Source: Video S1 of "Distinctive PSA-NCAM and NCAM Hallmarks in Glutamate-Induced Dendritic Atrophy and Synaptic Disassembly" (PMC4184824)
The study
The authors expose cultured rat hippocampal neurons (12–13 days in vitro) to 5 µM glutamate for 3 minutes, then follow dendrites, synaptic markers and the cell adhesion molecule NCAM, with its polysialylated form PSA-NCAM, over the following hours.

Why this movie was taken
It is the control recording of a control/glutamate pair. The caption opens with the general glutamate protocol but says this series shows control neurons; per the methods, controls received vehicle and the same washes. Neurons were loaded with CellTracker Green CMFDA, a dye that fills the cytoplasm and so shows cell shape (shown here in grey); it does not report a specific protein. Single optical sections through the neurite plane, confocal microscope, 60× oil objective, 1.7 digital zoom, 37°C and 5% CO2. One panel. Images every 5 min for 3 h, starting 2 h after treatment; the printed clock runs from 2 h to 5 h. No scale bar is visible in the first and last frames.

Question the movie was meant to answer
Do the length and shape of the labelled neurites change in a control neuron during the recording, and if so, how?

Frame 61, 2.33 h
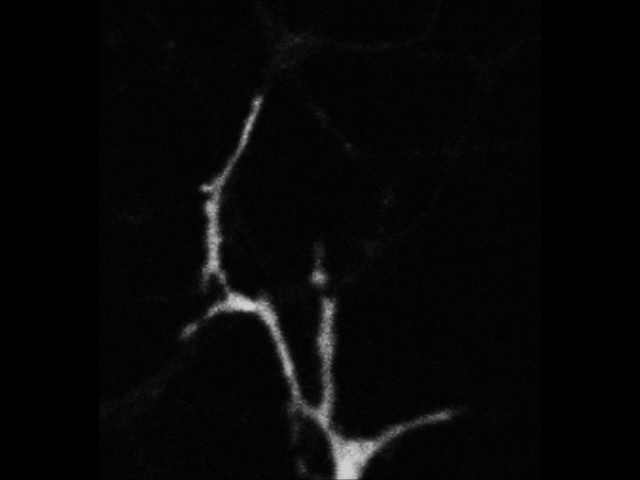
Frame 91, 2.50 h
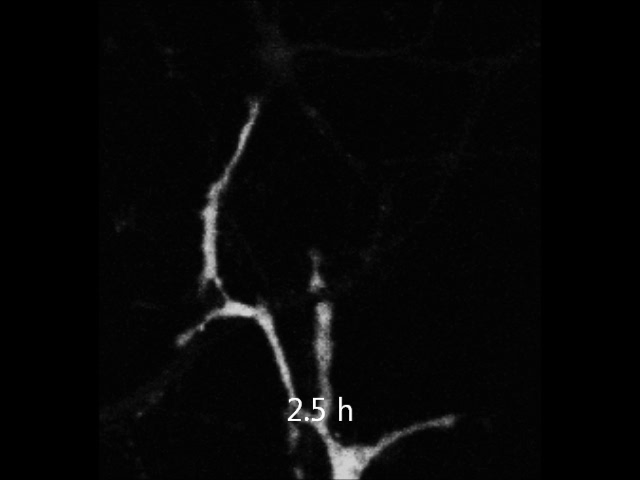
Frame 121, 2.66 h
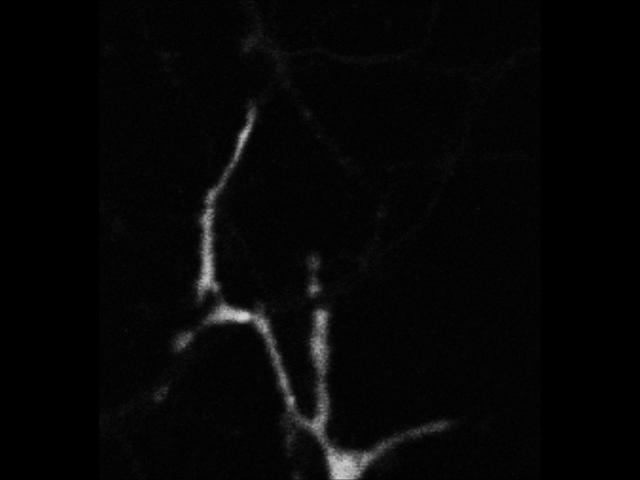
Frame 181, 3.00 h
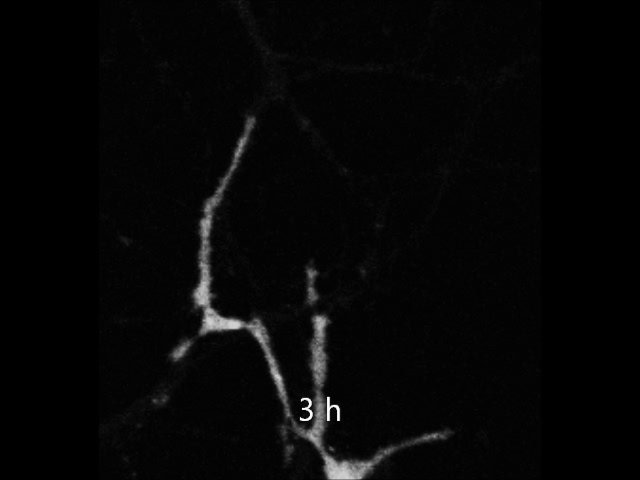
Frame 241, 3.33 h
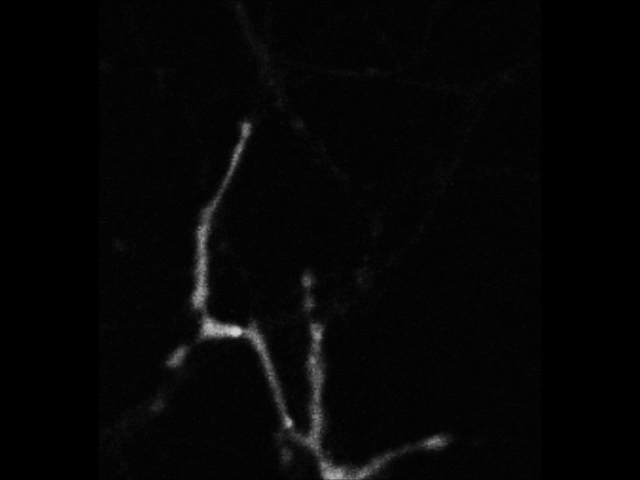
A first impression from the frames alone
The long process changes how it attaches: a thin oblique neck and empty notch give way to a broad triangular junction. Seen: through 2.67 h the long process ends in a small fork, with a spur and a thin neck reaching obliquely to the bridge. At 2.83 h the notch is filled and the process meets the junction's outer corner, above the old spur, and this lasts to 5 h while distances to the middle shaft barely change. Inference: the spur may have met and merged with the neighbouring membrane, or a membrane web may have zipped up between the two shafts, so the attachment point slid outward without any shaft moving. Such branch-point remodelling in an untreated mature-looking arbor within ten minutes would be notable. Alternatives are a tilted junction cut at a new depth, or a process that merely lies over the bridge.

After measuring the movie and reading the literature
Dendrite branch point looks filled within ten minutes
In one untreated cultured neuron, a dark notch beside a thin neck at one dendrite branch point looked filled ten minutes later and stayed so for over two hours, but with a single optical slice a change of shape cannot be told for certain from a tilt of the branch.

The decisive test, a z-stack, does not exist for this movie, and the substitute I could run came out mixed. What follows concerns one branch point in one control neuron.

The apparent change is there. From 2.00 to 2.67 h a long dendrite ends in a small fork: a spur on the left and a thin oblique neck on the right, enclosing a dark notch above a bridging branch. At 2.83 h the notch is filled and the bridge ends in a bright triangle. Notch brightness relative to the dendrite is 0.04-0.10 in 5 of 5 earlier images and 0.40-0.86 in 14 of 14 later ones. Among 307 overlapping dark boxes beside shafts, only 7 show such a lasting step, all on this notch. Images are ten minutes apart, which bounds the duration.

Tracked shafts move under 3 px across the step, while the neck's narrowest part lies about 9 px further left, roughly 2 µm by the figure's scale bar. A constriction and a spur remnant persist, so the new joint is not uniformly broad and the spur did not simply vanish into it.

Shape change is my leading reading, at about even odds. Artificial blur does not fill the notch. Using four brightness ratios, earlier images have close later partners that nevertheless differ in the notch. The image at 4.83 h, whose short branch is as dim as before, is still filled.

The evidence against is substantial. The short branch next to the notch brightened with the switch and lies outside its earlier range in 13 of 14 later images; including it makes every match poor. The dendrite is narrower and sharper in most later images. Neck and left arm had faded over the preceding images, and total junction signal then rose 1.6-fold in one step. A lasting tilt of this corner into the optical section would explain these. The cause, any membrane web and any fusion are untested; the cytoplasmic dye cannot report fusion. A bright packet reaches the corner two hours too late to explain the step.

None of the three other movies shows an abrupt filling; the glutamate-treated hub in S2 broadens slowly, and there is no second dye-filled control.

The paper's Fig. 3B displays both states, at 2.5 and 3 h, without comment; it measures terminal branch length. The nearest paper opened describes axon zippering and cites fast branch-point shifts; neurite widening by actin waves is also known. A lasting filled crotch in a dendrite is what would remain new, if depth were excluded. Interest is low.

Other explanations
1) Tilted junction cut at a new depth, about 0.38. For: short branch beside the notch brightens (13 of 14 later images outside the earlier range); process width and sharpness shift; total signal up 1.6-fold; prior gradual fading; shaft ratio dipped at k4 and recovered (0.78 to 0.91). Against: k8, k16 and k17 keep the filling although blurred or dim, and artificial blur does not fill the notch. A lasting one-way tilt of just this corner is not excluded. 
2) Process merely lies over the bridge, about 0.07: a single section cannot exclude it; the neck looks continuous before and after. 
3) Spur merged with neighbouring membrane, about 0.03: a spur remnant persists at k5 and a cytoplasmic dye does not report fusion. 
4) Encoding, clock or drift artefact, below 0.02: frames repeat within blocks, the site is away from the clock, and Fig. 3B shows it. 
As a cause within the best reading: cytoplasm or cargo moving left along the bridge. For: right end thins 14.9 to 11.0 px and a bright packet ends at the corner by k17-k18. Against: left gain (+420) far exceeds right loss (-39), and the packet arrives two hours late.

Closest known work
Nearest: PMC5478281 (passages opened). Olfactory axons zipper along their shafts, and it states, citing earlier work, that breaking the tension balance at a branch point causes a fast shift of its position. Same: junction position can change quickly. Differs: unbranched axons of different cells; no filled dendritic crotch. What would be left as new is the lasting filling of one dendritic crotch in an untreated hippocampal neuron while the shafts stay still, if it is not a depth effect. 
PMC4805541 (passages opened): actin waves transiently widen neurites of young hippocampal neurons. Differs: early stage, travelling, transient. 
PMC6168249 (passages opened): actin blobs move in fly dendrites and stall where branches form. Differs: fly, actin marker, new branches. 
PMC10630926: abstract opening only, not opened. 
Ten searches found no report of this exact change; title and abstract search is weak evidence of absence.

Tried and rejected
Blur as the source of the filling: rejected. Drift: rejected. Leftward redistribution within the bridge as sole cause: rejected, because total in-plane signal rises. Depth change: NOT rejected; the match holds with four ratios but is poor once the adjoining short branch is included. The first plane match was contaminated by the clock on the mid shaft and redone with clock-free windows. A first registration script failed on an unsupported option. Change scans of S2-S4 were dominated by clock and faint sites.

